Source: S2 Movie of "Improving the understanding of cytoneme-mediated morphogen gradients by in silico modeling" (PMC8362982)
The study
The authors build a computer model of how Hedgehog, a signalling protein, is distributed through cytonemes (thin, actin-based, filopodia-like membrane protrusions), and compare it with measurements in two Drosophila tissues, the wing imaginal disc and the pupal abdominal histoblast nests.

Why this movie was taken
It is part of the basic description of wild-type cytonemes in living pupae, at the basal side of the abdominal histoblast epithelium. Anterior (A) compartment cells, which receive Hedgehog, express LifeActin-RFP; posterior (P) compartment cells, which produce it, express membrane mCD8-GFP. The Gal4/UAS and QF/QUAS systems are used together; the markers are stated not to affect cytoneme dynamics. Left panel: merge (A red, P green); middle: A channel alone; right: P channel alone, both in greyscale. Confocal stacks were taken every 1 min (printed clock 0 to 15 min) and deconvolved. Scale bar 15 µm; in the right panel it can be hard to see against bright signal.

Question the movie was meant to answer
What do the protrusions of A and P compartment cells look like in living tissue, and what, if anything, do they do over time?

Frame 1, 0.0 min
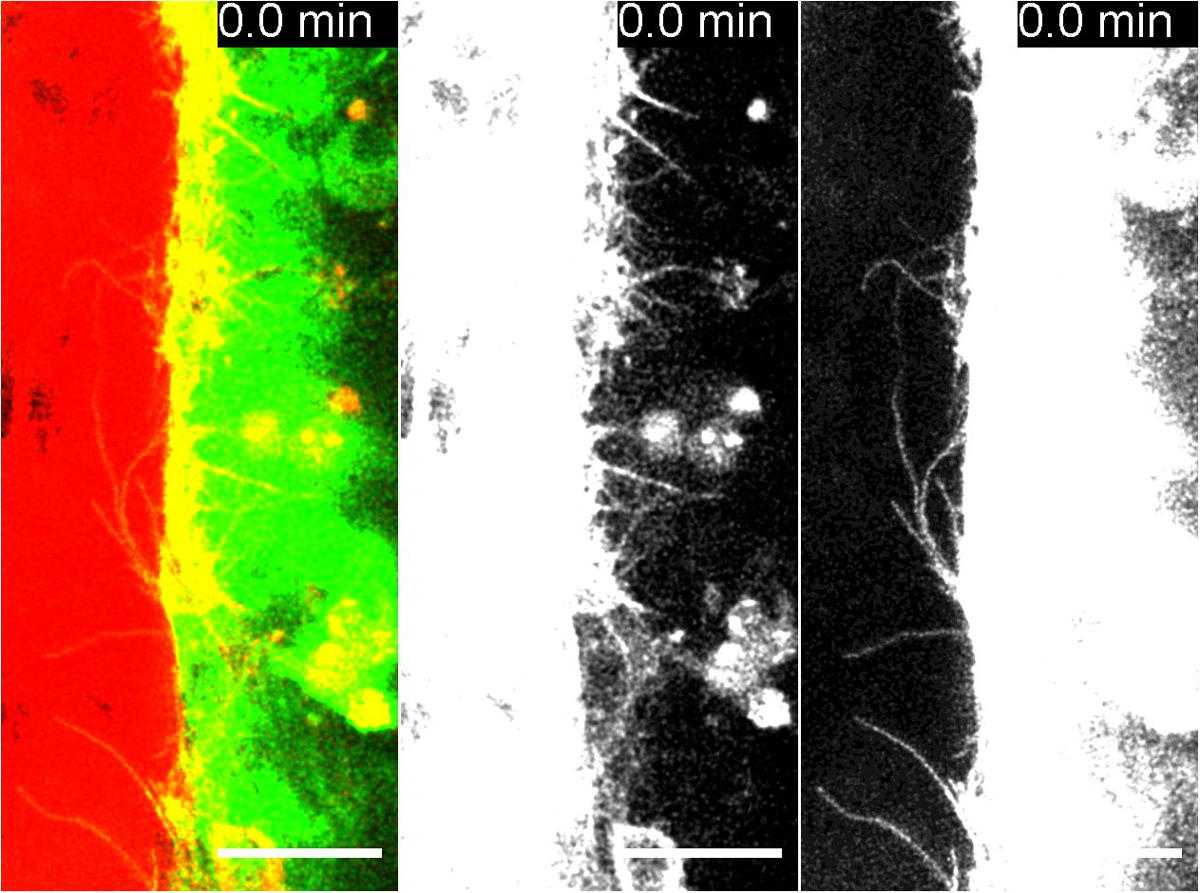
The abdominal histoblasts meet here at the A/P compartment border, seen at their basal side. P cells make Hedgehog, while A cells carry its receptor Patched and respond to it. Hedgehog is lipid-modified and membrane-bound, so it is not expected to diffuse freely. In this tissue and the wing disc, other work supports transfer at contacts between actin-based cytonemes from both sides (PMC5565369), so their reach and lifetime should help shape the gradient. The movie asks how these protrusions look and whether they change within minutes.

At time zero, both compartments already have protrusions extended across the border. mCD8-GFP outlines P cytonemes running into A territory: several are gently curved and about 10–15 µm long, while one thin process turns and runs roughly parallel to the border for much farther. Some converge near their bases, as branches or as separate cytonemes lying together. LifeActin-RFP shows A cytonemes entering P territory, mostly straighter and up to about 10 µm, consistent with actin cores. The markers overlap in a strip along the border, probably through dense short protrusions, although saturated cell bodies obscure their origins. The lobed bodies bright in both channels probably lie just beneath the P cells: a depth stack of what looks like the same nest shows similar bodies basal to the epithelium. They may be hemocytes, which engulf extruded larval cells in this tissue (PMC8967408), or debris. One frame cannot tell growing cytonemes from stable or retracting ones.

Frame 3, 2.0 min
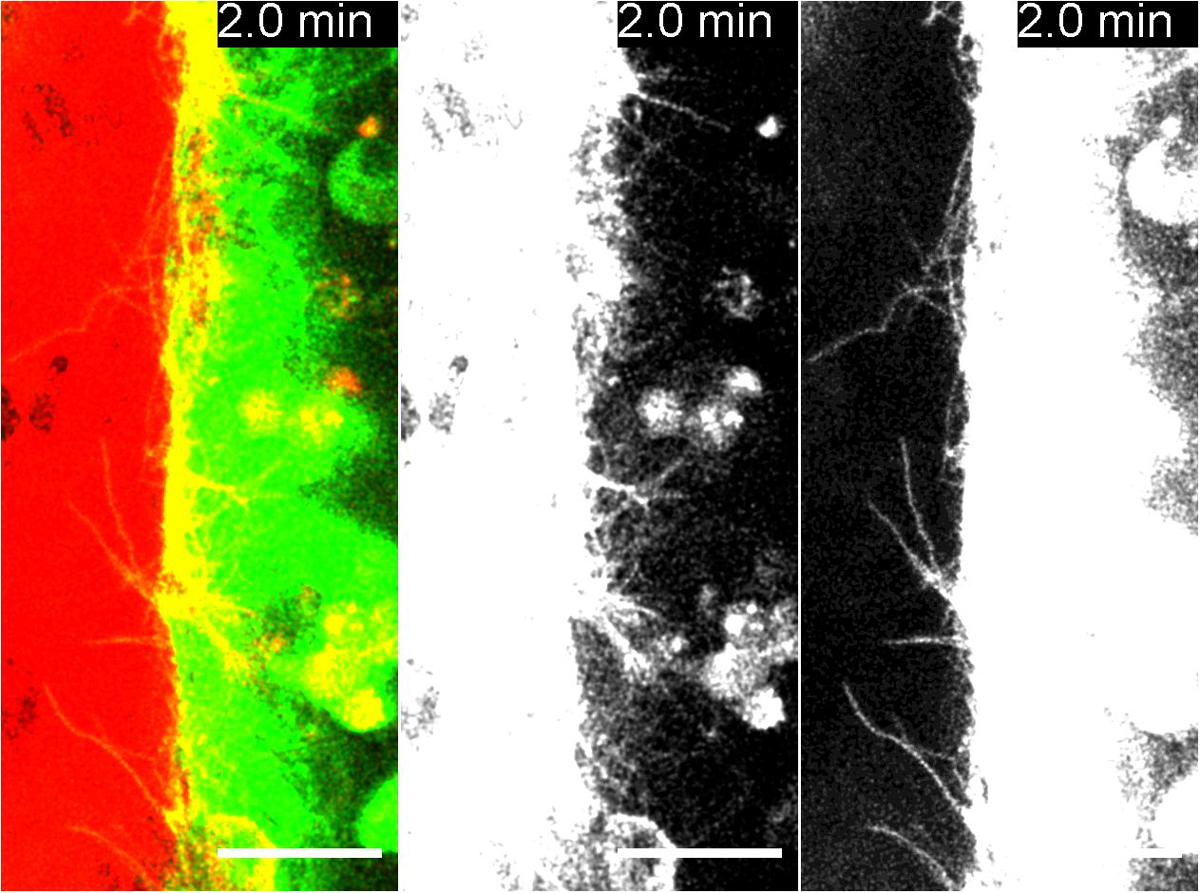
Cytonemes on both sides of the border are being remodelled within minutes, and neighbours behave differently. Of the P cytonemes, one near the middle shortens from about 11 to 7 µm, mostly in the first minute, and the lowest pulls back steadily by about 5 µm. Between them, another extends slightly and now looks forked. In the upper cluster, a hooked process is replaced by one reaching about 15 µm into A territory, while others appear along the border. The long border-parallel process lost its upper stretch within one minute; it may have been two cytonemes that separated, or part may have left the imaged plane, rather than one retracting that fast.

A cytonemes also turn over: curved ones fade, one straight one reaches slightly farther, and a lower fan brightens in LifeActin, suggesting actin gathering there. Local actin assembly and disassembly probably drive these independent changes, making contacts, and perhaps Hedgehog transfer, intermittent.

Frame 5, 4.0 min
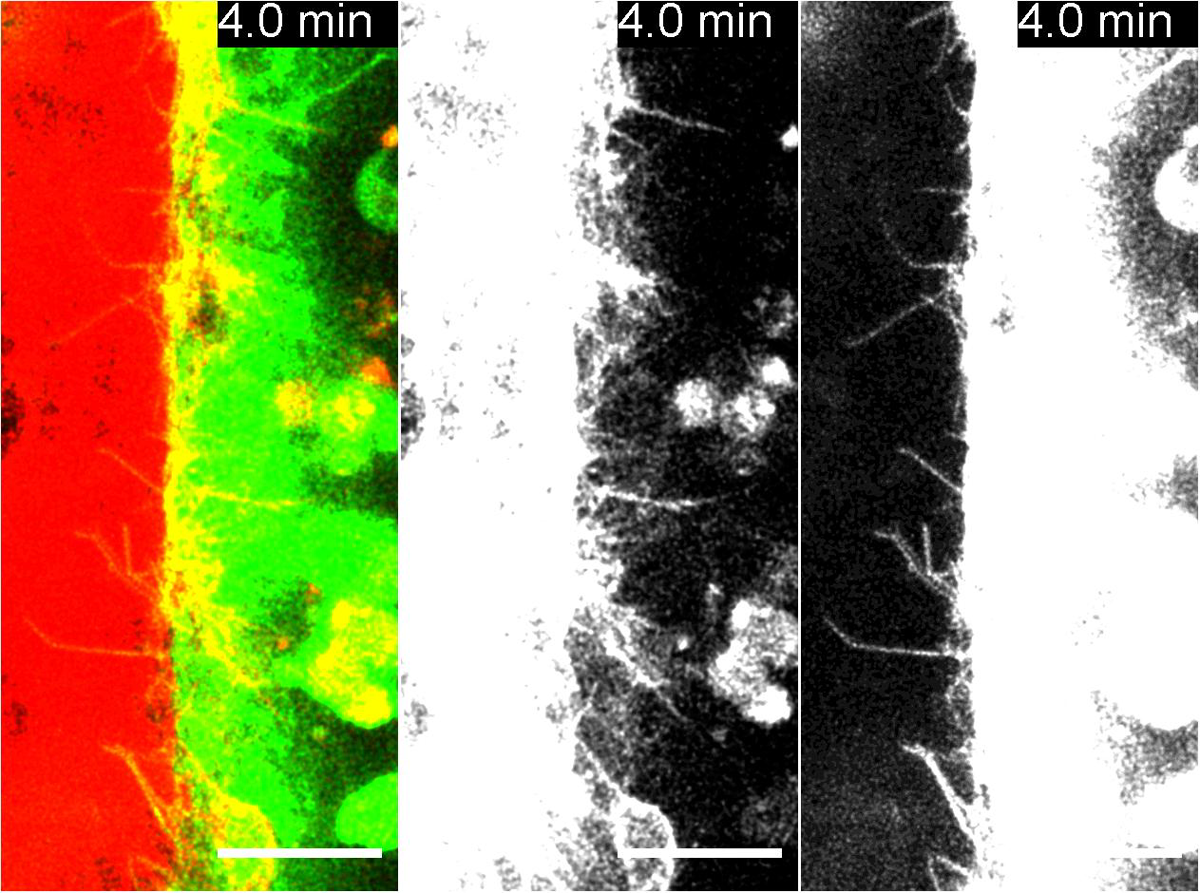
Cytonemes switch between growing and shrinking, each on its own schedule. The middle P cytoneme that had shortened to about 7 µm regrows by about 3 µm each minute, reaching about 13 µm with a bent tip by 4 min, so retraction does not always end in loss. Nearby P cytonemes go the other way: the longer of a curved pair drops from about 14 to 6 µm, the forked one shortens from about 15 to 10 µm while its mCD8 outline thickens, perhaps as membrane gathers or its branches bundle, and the long one of the upper cluster pulls back to about 11 µm. Above the pair, another cytoneme appears within one minute at about 7 µm and then holds that length, though it could have swung into the imaged plane.

A cytonemes are equally mixed. The topmost barely changes. A branched one in the middle first lengthens its bent arm, reaching about 14 µm at 3 min, then loses the arm within one minute and is left straighter, at about 10 µm. The lower fan loosens as one thin process advances. Different balances of actin assembly and disassembly, some near zero, probably set contact durations.

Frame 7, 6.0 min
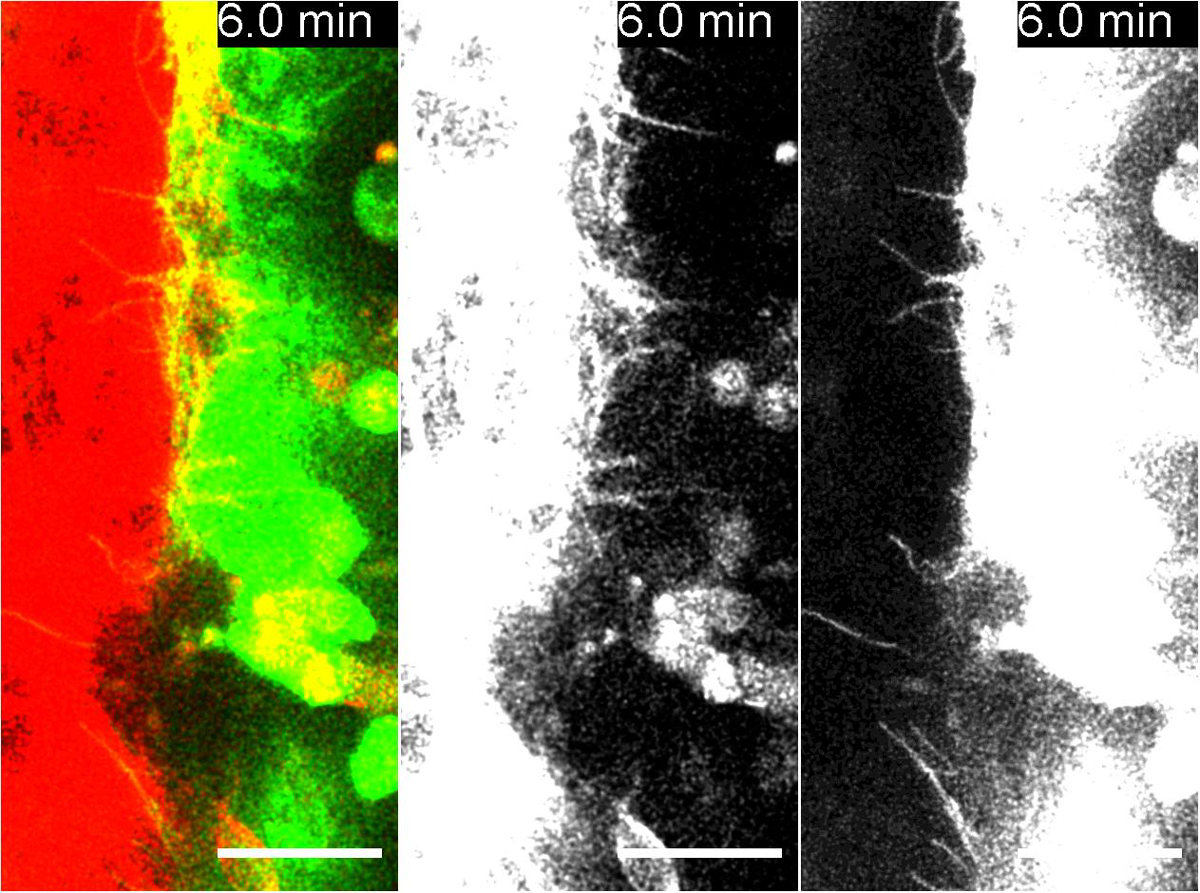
Around the lower part of the border, the basal epithelium leaves the imaged volume, probably because the tissue bends or something presses against it. LifeActin and mCD8 both dim there, first on the P side by 5 min, then on the A side by 6 min, where the gap reaches about 7 µm into A territory. The labelled bodies next to it shift about 4–5 µm toward the A cells over the same two minutes, so whatever opens the gap may also move them, or they may be part of it. Cell loss or detachment could also remove signal, but the regrown middle P cytoneme, now the long one beside the gap, stays visible though its base has vanished, and straight P processes remain below. That favours displacement, so the lower A fan's disappearance should not be read as retraction.

Away from the gap, cytonemes keep turning over independently. The 7 µm P cytoneme that had held its length withdraws almost completely within two minutes, and the long one of the upper cluster shortens from about 11 to 7 µm in the first minute, then changes little. The regrown middle P cytoneme had grown for a third minute at about 3 µm/min, straightening and reaching at least 15 µm by 5 min, before its base disappeared. The topmost A cytoneme persists, while a second A process becomes distinct alongside the middle one.

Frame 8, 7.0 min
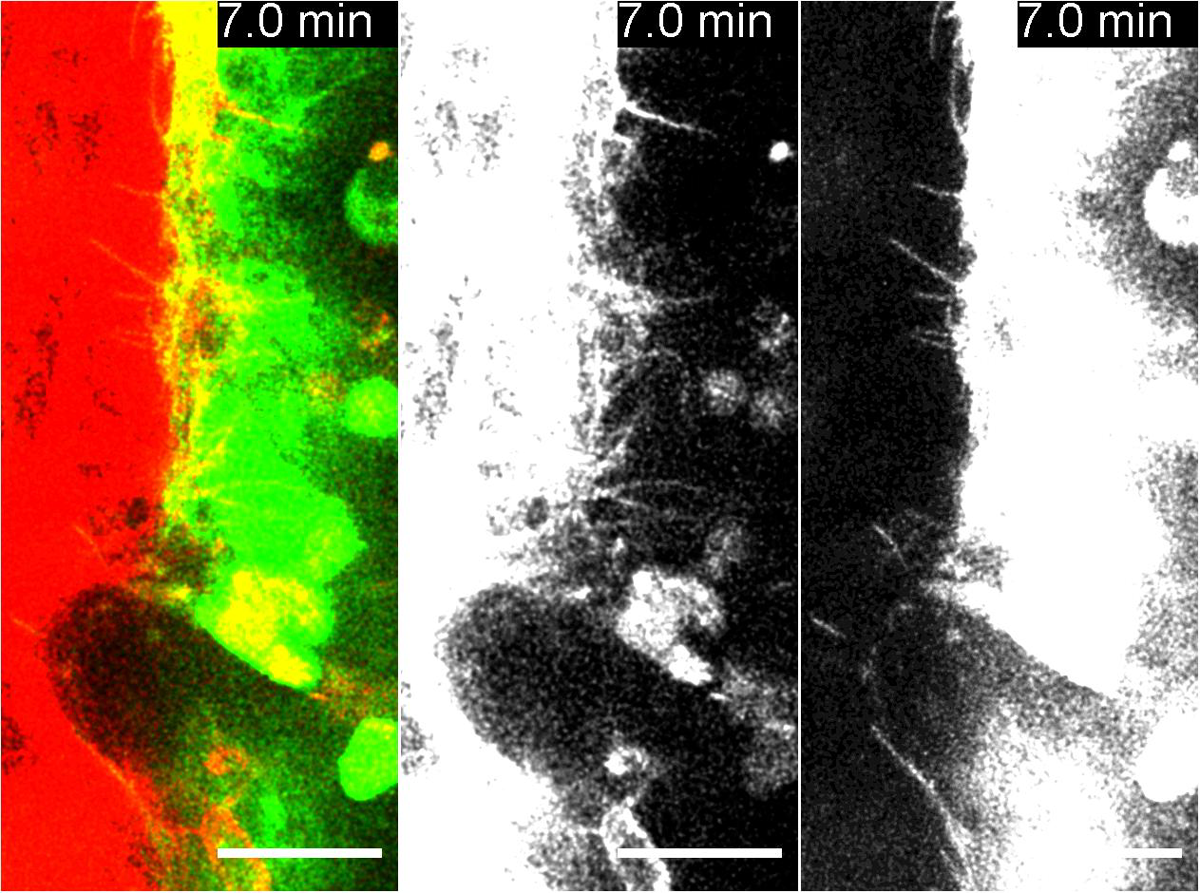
The basal epithelium is being pushed out of the imaged volume over a wider area, now with a smooth, rounded front that advances about 4–5 µm farther into A territory in one minute. The labelled bodies follow behind it, moving another 3 µm or so toward the A cells, and a faint mCD8 trace follows part of the front. This fits a body, perhaps a cell or cluster that is only partly labelled, pressing on the surface, though a fold could look similar. The lower P cytoneme beside the gap keeps the gentle bow it took on as the gap opened. The long P cytoneme keeps only a distal piece of about 3 µm ahead of the front. Losing its middle while the outer part stays nearly in place supports displacement rather than retraction from the tip.

Higher up, the uppermost P cytoneme of the mid-border group shortens from about 6 to 4 µm, its curved neighbour disappears leaving only short processes nearby, and the straight one between them holds near 7–8 µm. The topmost A cytoneme also persists. Nearer the gap, A processes now fan obliquely or arch, so remodelling and tissue movement may both contribute there.

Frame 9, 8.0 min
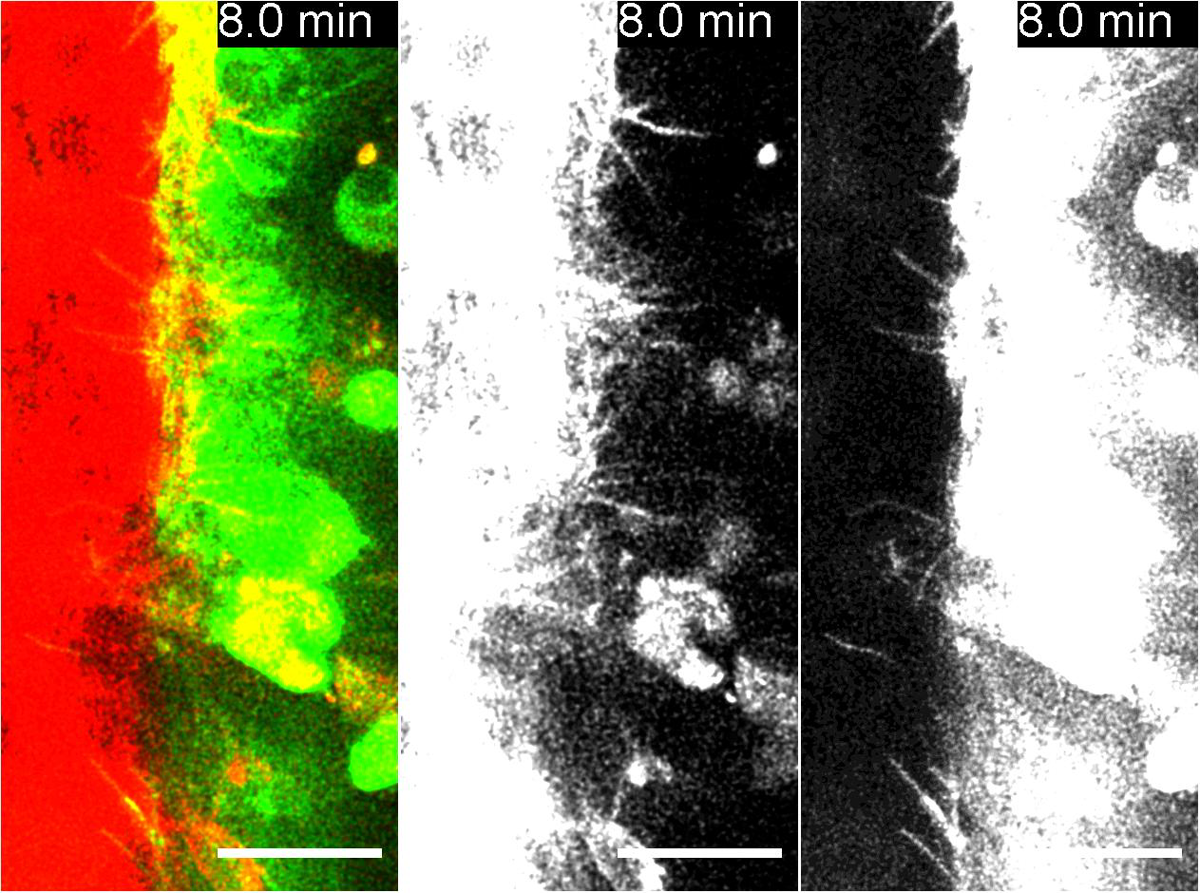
The displaced basal epithelium is coming back into the imaged volume. LifeActin returns over much of the gap, whose smooth front breaks up and withdraws several micrometres toward the border, and the labelled bodies stop advancing and move back by about 1 µm. The long P cytoneme's visible piece grows from about 3 to 6 µm, mainly at its base side, while its tip shifts by only about 2 µm. Rapid regrowth from the base is unlikely, so this strengthens the case for displacement over cell loss. The lower P cytoneme that was bowed is now straighter, as if released from pressure, but its tip also lies about 4 µm closer to its base, so it may be retracting too. A transient pressing body or a relaxing fold would fit equally well. Just above the gap, a thin P process of about 9 µm now arches into A territory.

Away from the gap, turnover continues. The uppermost P cytoneme of the mid-border group shortens to about 2–3 µm, while one of the short processes below the straight P cytoneme reaches roughly 6–7 µm. The topmost A cytoneme still persists, and a new oblique one of about 6 µm appears just below it. Nearer the gap, the arched A processes give way to a straighter one, perhaps partly through tissue recoil.

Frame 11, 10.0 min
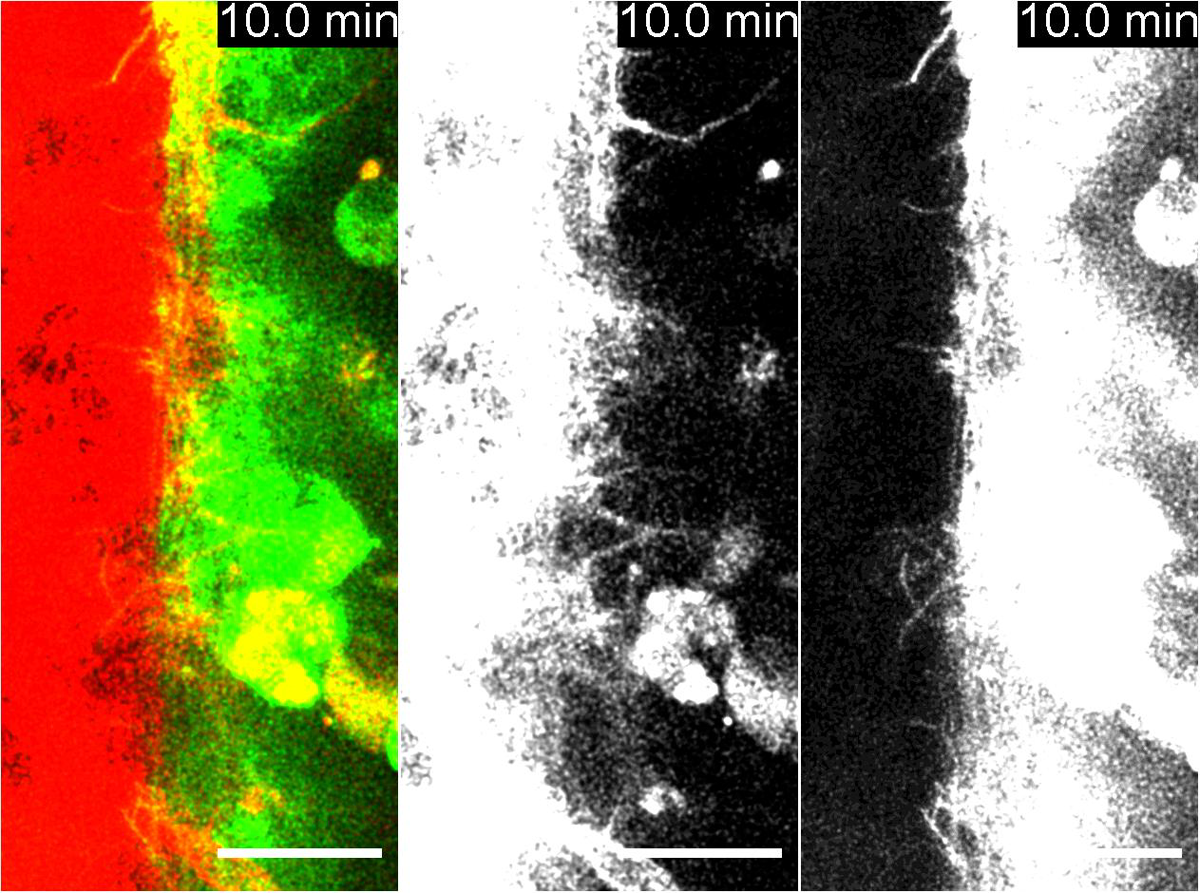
Some cytonemes grow fast while neighbours collapse. The topmost A cytoneme, the most stable so far, lengthens from about 8 to 14 µm in one minute and to roughly 16 µm by the next. Its new LifeActin-positive outer part bends sharply and by 10 min lies within about 0.5 µm of a thin mCD8 process that was already there at 8 min without LifeActin. It has probably grown along an existing P membrane, though the two could cross at different depths, or two A processes could have joined. The oblique A cytoneme below it withdraws, and thin middle A processes fade.

Among P cytonemes, the uppermost at the border grows to about 7–8 µm within a minute and then brightens. Lower down, the straight one that had held near 7–8 µm is lost in one minute, while the one that had shrunk to 2–3 µm regrows to 4–5 µm. Past stability therefore does not predict the next minute.

LifeActin at the gap returns further by 9 min, then levels off. By then the long P cytoneme's visible piece reaches nearly back to the border, further supporting displacement. Its tip has also drawn back about 4 µm in that minute, leaving 7–8 µm, so it is truly retracting as well; it is gone by 10 min. Just above the gap, P processes curl into a hooked shape.

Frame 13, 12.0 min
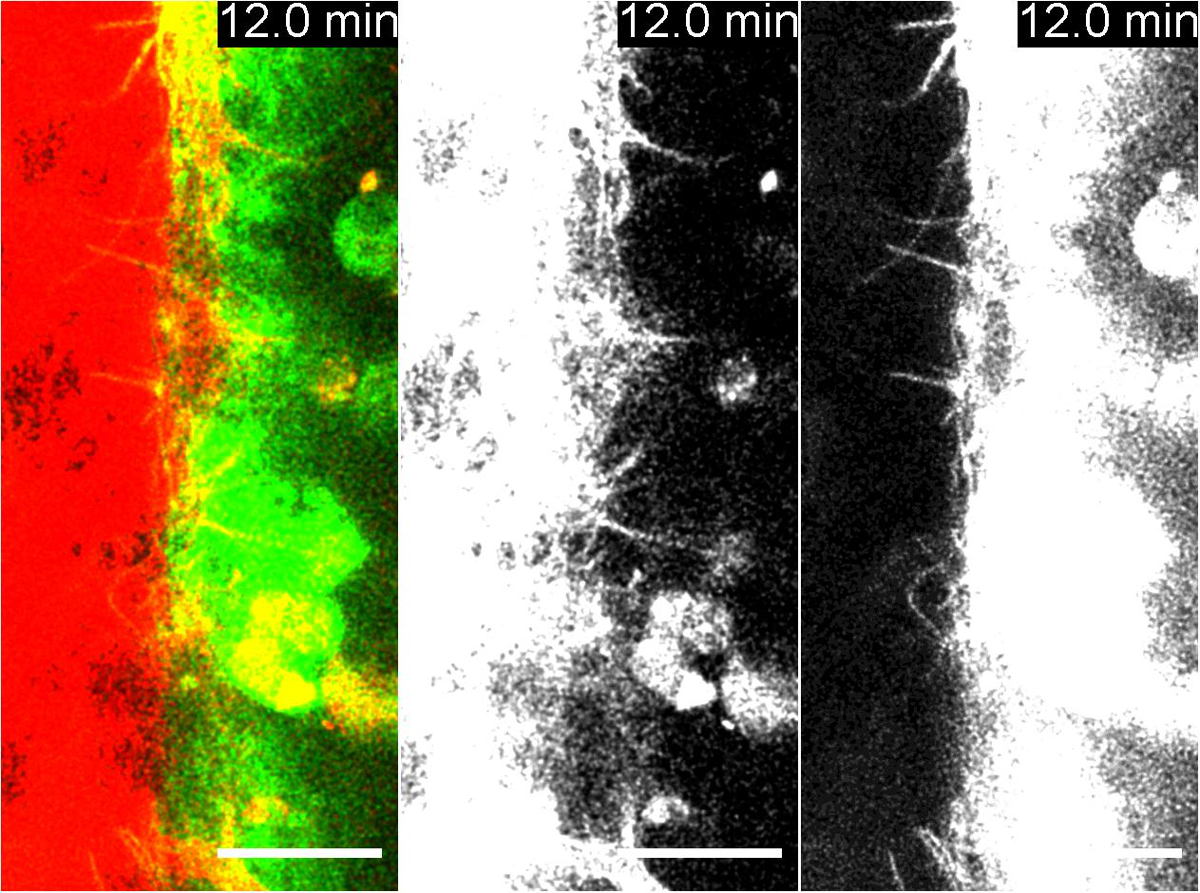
The newest reach of the topmost A cytoneme proves short-lived, while other cytonemes build out quickly on both sides. Its sharply bent outer part largely disappears from the LifeActin channel by 11 min, leaving a straighter process of about 8 µm. The thin mCD8 process remains near the lost path at 11 min, which favours growth along a P membrane. The A cytoneme may have lost its hold there, or its outer actin may have disassembled.

In the mid-border group, a P cytoneme absent at 10 min reaches about 7–8 µm within one minute, then holds, while another of about 5 µm appears at the top by 12 min. A long, faint P process also becomes visible, faintly at 11 min and clearly by 12 min: about 16 µm long, it runs obliquely across the straight P cytonemes without visibly joining them. Lower down, LifeActin gathers in a thick curl at the border at 11 min; by 12 min straighter oblique A processes of up to 7 µm stand there, perhaps built from that actin. A neighbouring A cytoneme persists throughout, and near the still partly dim gap, the curled P processes persist as a small hooked loop.

